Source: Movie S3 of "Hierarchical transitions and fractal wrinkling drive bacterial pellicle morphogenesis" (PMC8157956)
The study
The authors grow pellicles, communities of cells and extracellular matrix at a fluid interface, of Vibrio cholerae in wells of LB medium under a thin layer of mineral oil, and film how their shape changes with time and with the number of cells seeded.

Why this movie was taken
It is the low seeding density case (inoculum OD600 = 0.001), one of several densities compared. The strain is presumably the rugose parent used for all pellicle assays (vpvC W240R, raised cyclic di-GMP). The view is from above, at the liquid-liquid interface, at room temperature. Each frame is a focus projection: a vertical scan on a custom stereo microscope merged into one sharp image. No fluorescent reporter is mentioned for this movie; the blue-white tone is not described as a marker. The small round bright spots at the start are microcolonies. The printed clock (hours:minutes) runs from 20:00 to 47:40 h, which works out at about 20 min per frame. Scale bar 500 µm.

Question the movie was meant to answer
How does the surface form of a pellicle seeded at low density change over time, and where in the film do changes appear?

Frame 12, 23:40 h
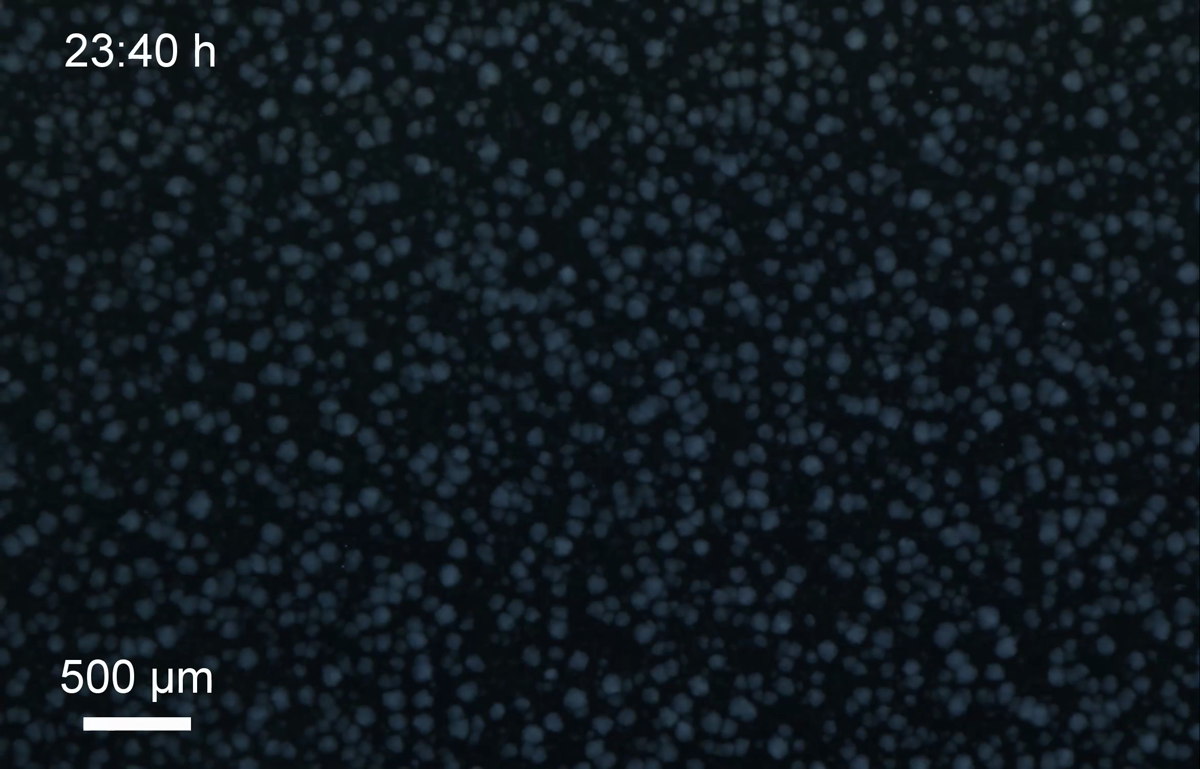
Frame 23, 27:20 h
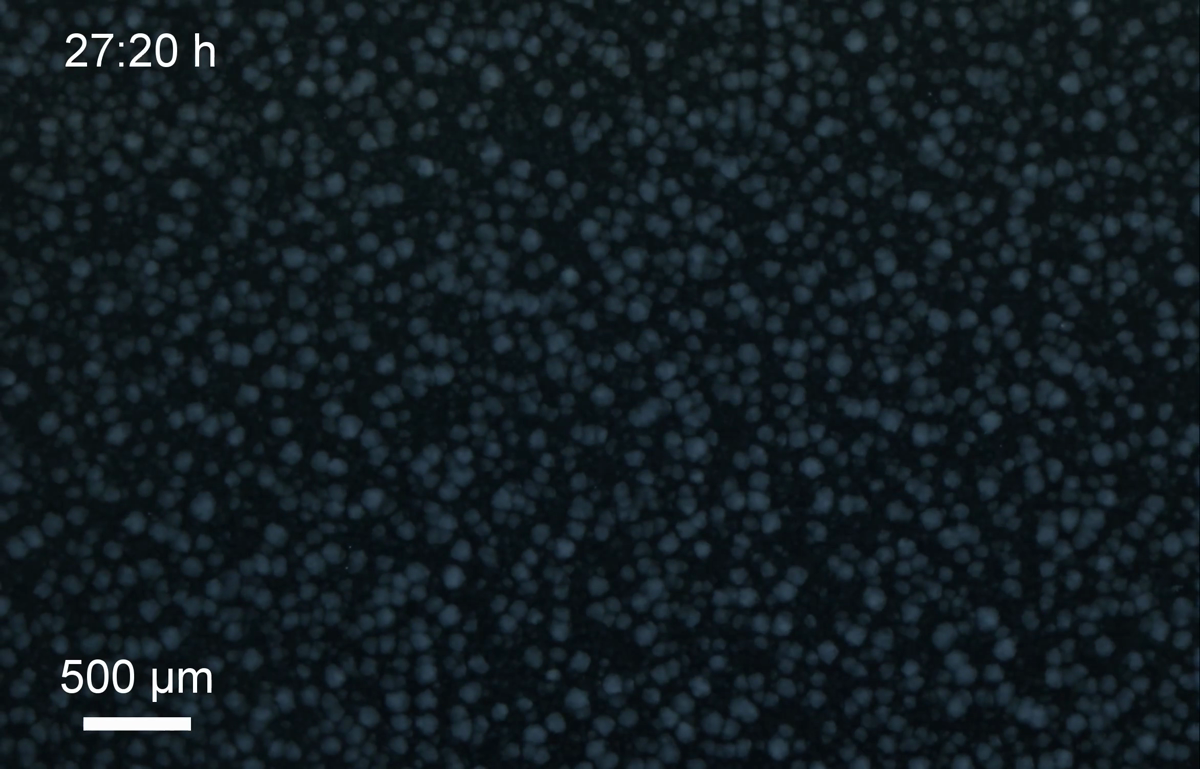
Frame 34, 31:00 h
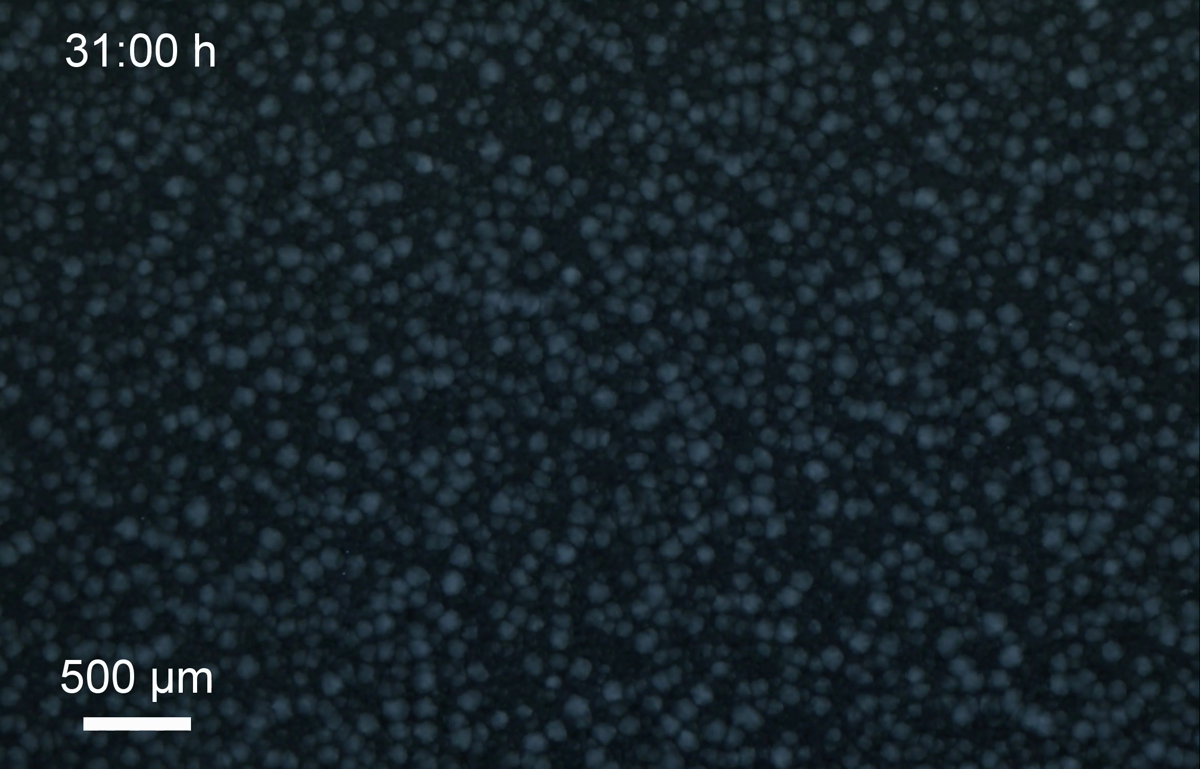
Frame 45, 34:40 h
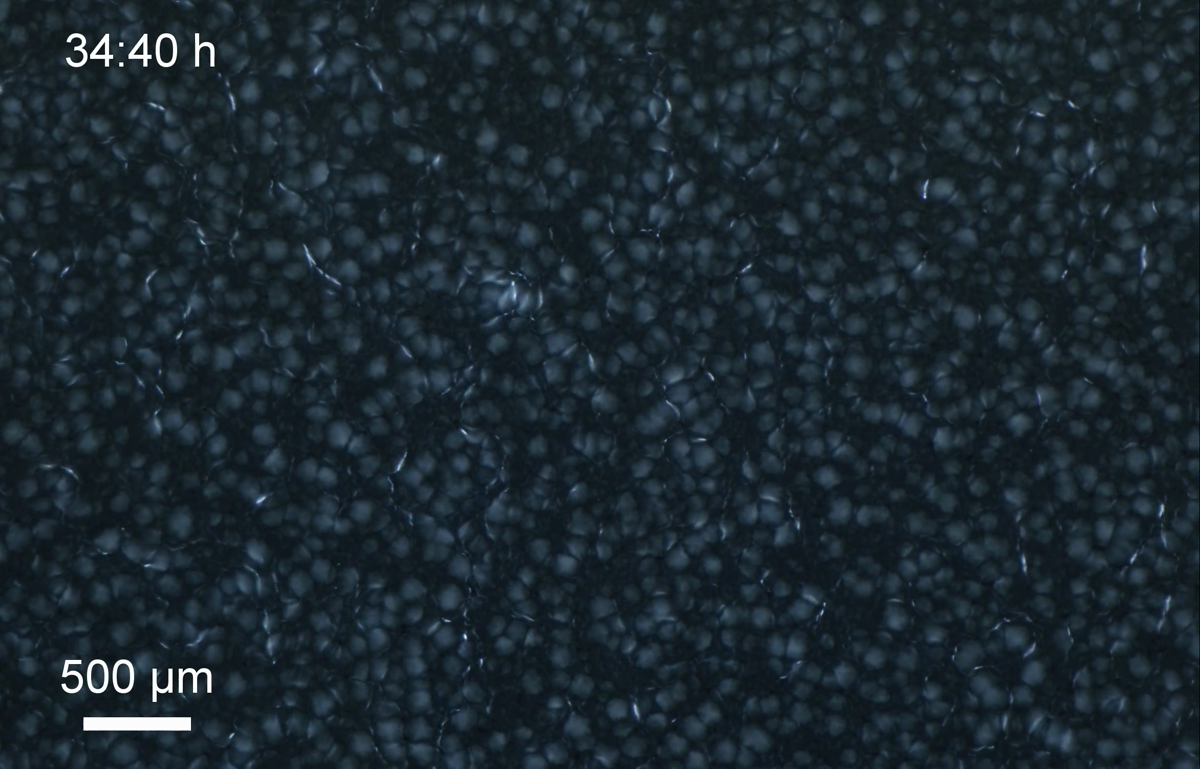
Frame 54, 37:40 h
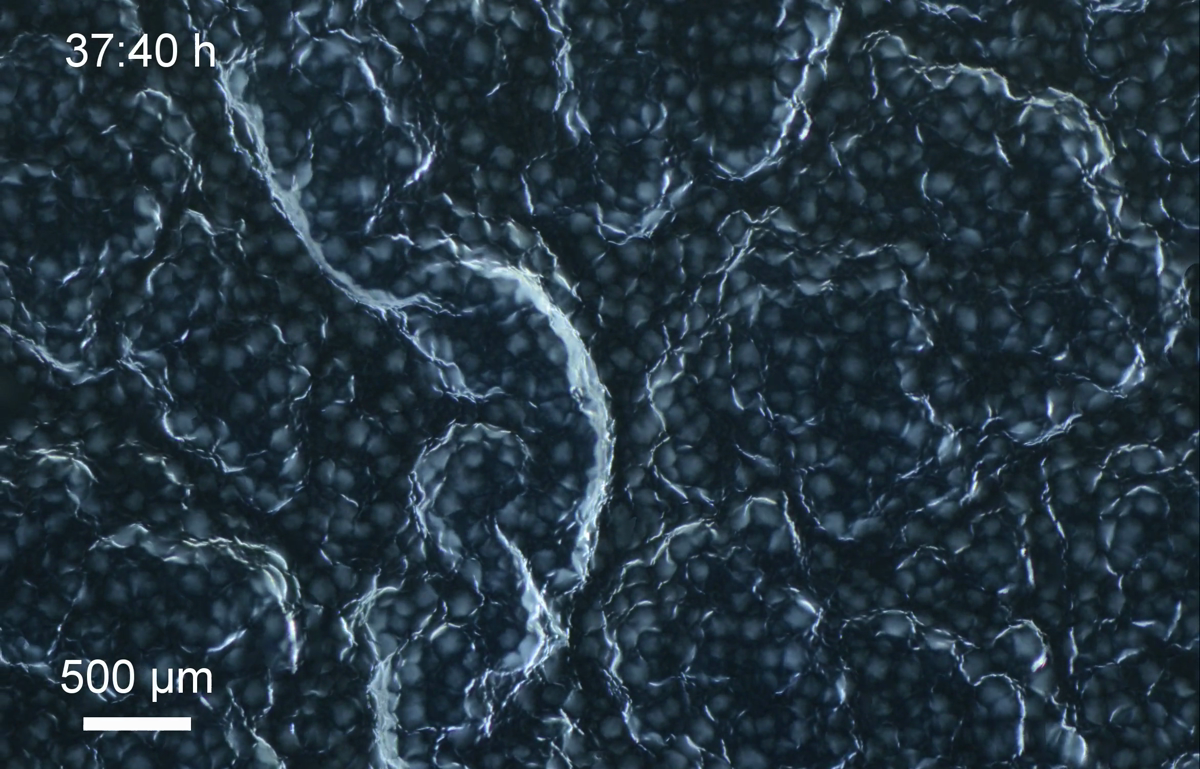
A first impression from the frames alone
The film spreads in plane before creasing while the microcolonies do not widen. Seen (earlier measurements): after about 11 h of little colony widening and a slight inward drift, spacing grows from about 29:00 h, peaks near 33:00 h and adds roughly 10% in area between 31:00 and 34:40 h. Colonies do not measurably enlarge up to about 33:40 h. Inference: three sources fit. New cells may fill the gaps, the matrix between colonies may swell osmotically (matrix osmotic swelling is known in V. cholerae biofilms), or folds forming outside the view may pull this region outward. The third would put the film under tension shortly before it creases, which would change the simple growth-compression account.

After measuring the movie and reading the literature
Floating bacterial film spreads sideways before it creases
In two of two movies that could be measured, the filmed patch of a floating cholera-bacteria film spread sideways by more than 10% in area before it wrinkled or creased; why it spread, and whether the embedded colonies grew with it, is not settled.

The cause of this spreading cannot be tested here: no movie shows labelled growth, a cut film, an osmotic change or the whole well at this density. What can be tested is whether the film spreads, and whether its colonies stay the same width meanwhile.

It spreads. Tracking the colony pattern shows the field first shrinking by 2.7% in area until 26:40, then expanding, by 10.9% between 31:00 and 34:40. The rate peaks near 33:00 at 3.4% per hour and falls as creases multiply, from a dozen glints at 33:00 to hundreds at 34:40. All evaluated neighbourhoods expand between 29:00 and 34:00. The stretch differs between axes, so a zoom effect is unlikely. The standard-mode movie, seeded ten times denser, does the same, by 12.6% before its wrinkles. That makes two of two measurable movies, each a single film.

Whether colonies widen is unresolved. Three brightness-based measures say they do not after 29:00. They are suspect late, because the gaps brighten and the same measure later reports colonies shrinking by 8% where the crops show none. Colony positions point the other way. Touching neighbours separate by 6-8%, against 4% for distant pairs (158 and 2907 pairs), whereas synthetic rigid colonies show the opposite order. Yet the excess is larger than uniform growth gives, and it also occurs earlier while the field contracts, so some bias may remain.

The likeliest cause is in-plane growth of the film, which the paper already invokes: a coverage layer fills and thickens between colonies before buckling. The early contraction does not fit plain growth. Osmotic swelling, known in V. cholerae colonies, may contribute. Tension has only indirect evidence against it: creases begin when expansion is fastest, and the denser film lengthens on both axes before wrinkling.

A well has fixed area, so a patch that expands must displace film elsewhere; that region is out of view. The whole-well movie, at high density and judged by eye, shows first wrinkles towards one side and folds shifting across the well. In the denser film the wrinkles compress the axis that spread least, within about 6°; the low-density film agrees only within about 26°. One clear case is a lead, not a rule.

The paper describes planar growth but, in the text, captions and figures viewed, plots no in-plane strain; one analysis would remove it by affine registration. Figures 1 and 3 were read by caption only. The finding is real spreading that fits the known growth-compression account.

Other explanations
1. Growth mainly in the gaps, colonies not widening (the reader's form): about 20%. For: three brightness-based size measures are flat. Against: touching pairs separate most, opposite to the rigid synthetic, though bias in those pairs is not excluded. This is a version of growth, with the source placed in the gaps.

2. Osmotic matrix swelling: about 10% as main cause, 30-40% as a contributor. For: V. cholerae colonies floated on LB at 4 °C widened 16% without growth. Against: nothing direct; not testable in these movies.

3. Outward pull by earlier folds elsewhere (tension): about 10%. For: in S4 the first wrinkles lie towards one side and folds then shift across the well (by eye, other density). Against, indirectly: creases start across the field at peak expansion, and S2 lengthens on both axes before wrinkling. A pull on all sides is not excluded. The deciding test, a cut at 32 h, was not done.

4. Magnification, lensing or tilt: under 5%. Stretch differs by axis and place. Methods refocus by moving the stage and register x-y by cross-correlation, which removes drift.

5. Tracking error in the field expansion: under 2%. Backward closure (0.014 px) is not independent evidence.

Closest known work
Nearest: PMC8157956 (source, opened and read). Same films; planar growth, gap filling, growth-driven buckling. What is left as new: the size, time course and axes of in-plane spreading before buckling in two of its movies.

PMC9561665 (opened, one keyword passage): V. cholerae pellicle follow-up; confluent layer, compressive stress, self-peeling mutants. The rest, including its movies, was not read, so it could contain more.

PMC5569112 (opened, keyword passages): matrix osmotic swelling expands colonies, also on LB. Differs: whole colonies, not a confined pellicle before wrinkling.

PMC6453567 (opened, keyword passages): biofilms on agar wrinkle from growth mismatch. Differs: solid substrate.

Trejo 2013 (B. subtilis pellicle wrinkling): seen only as a citation; title search did not return it; unread.

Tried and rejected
- Half-maximum and steepest-edge radii: flat to about 32:40, then falling as haze and creases rise; kept as evidence against my reading, not trusted after 33 h.
- Local scaling fit: recovers planted enlargement slightly low, fewer colonies pass later; also against colony widening.
- Centroid pair distances: separation up to 1.22, judged inflated; replaced by small-window tracking.
- Local area strain against later crease sites: rho 0.18 (frames 1-21), 0.24 (21-33), 0.02 (33-39); not the negative relation expected if creases form where spreading is least.
- Two scripts returned no output and were rewritten.
- S4 wrinkle position and fold shift: by eye only.

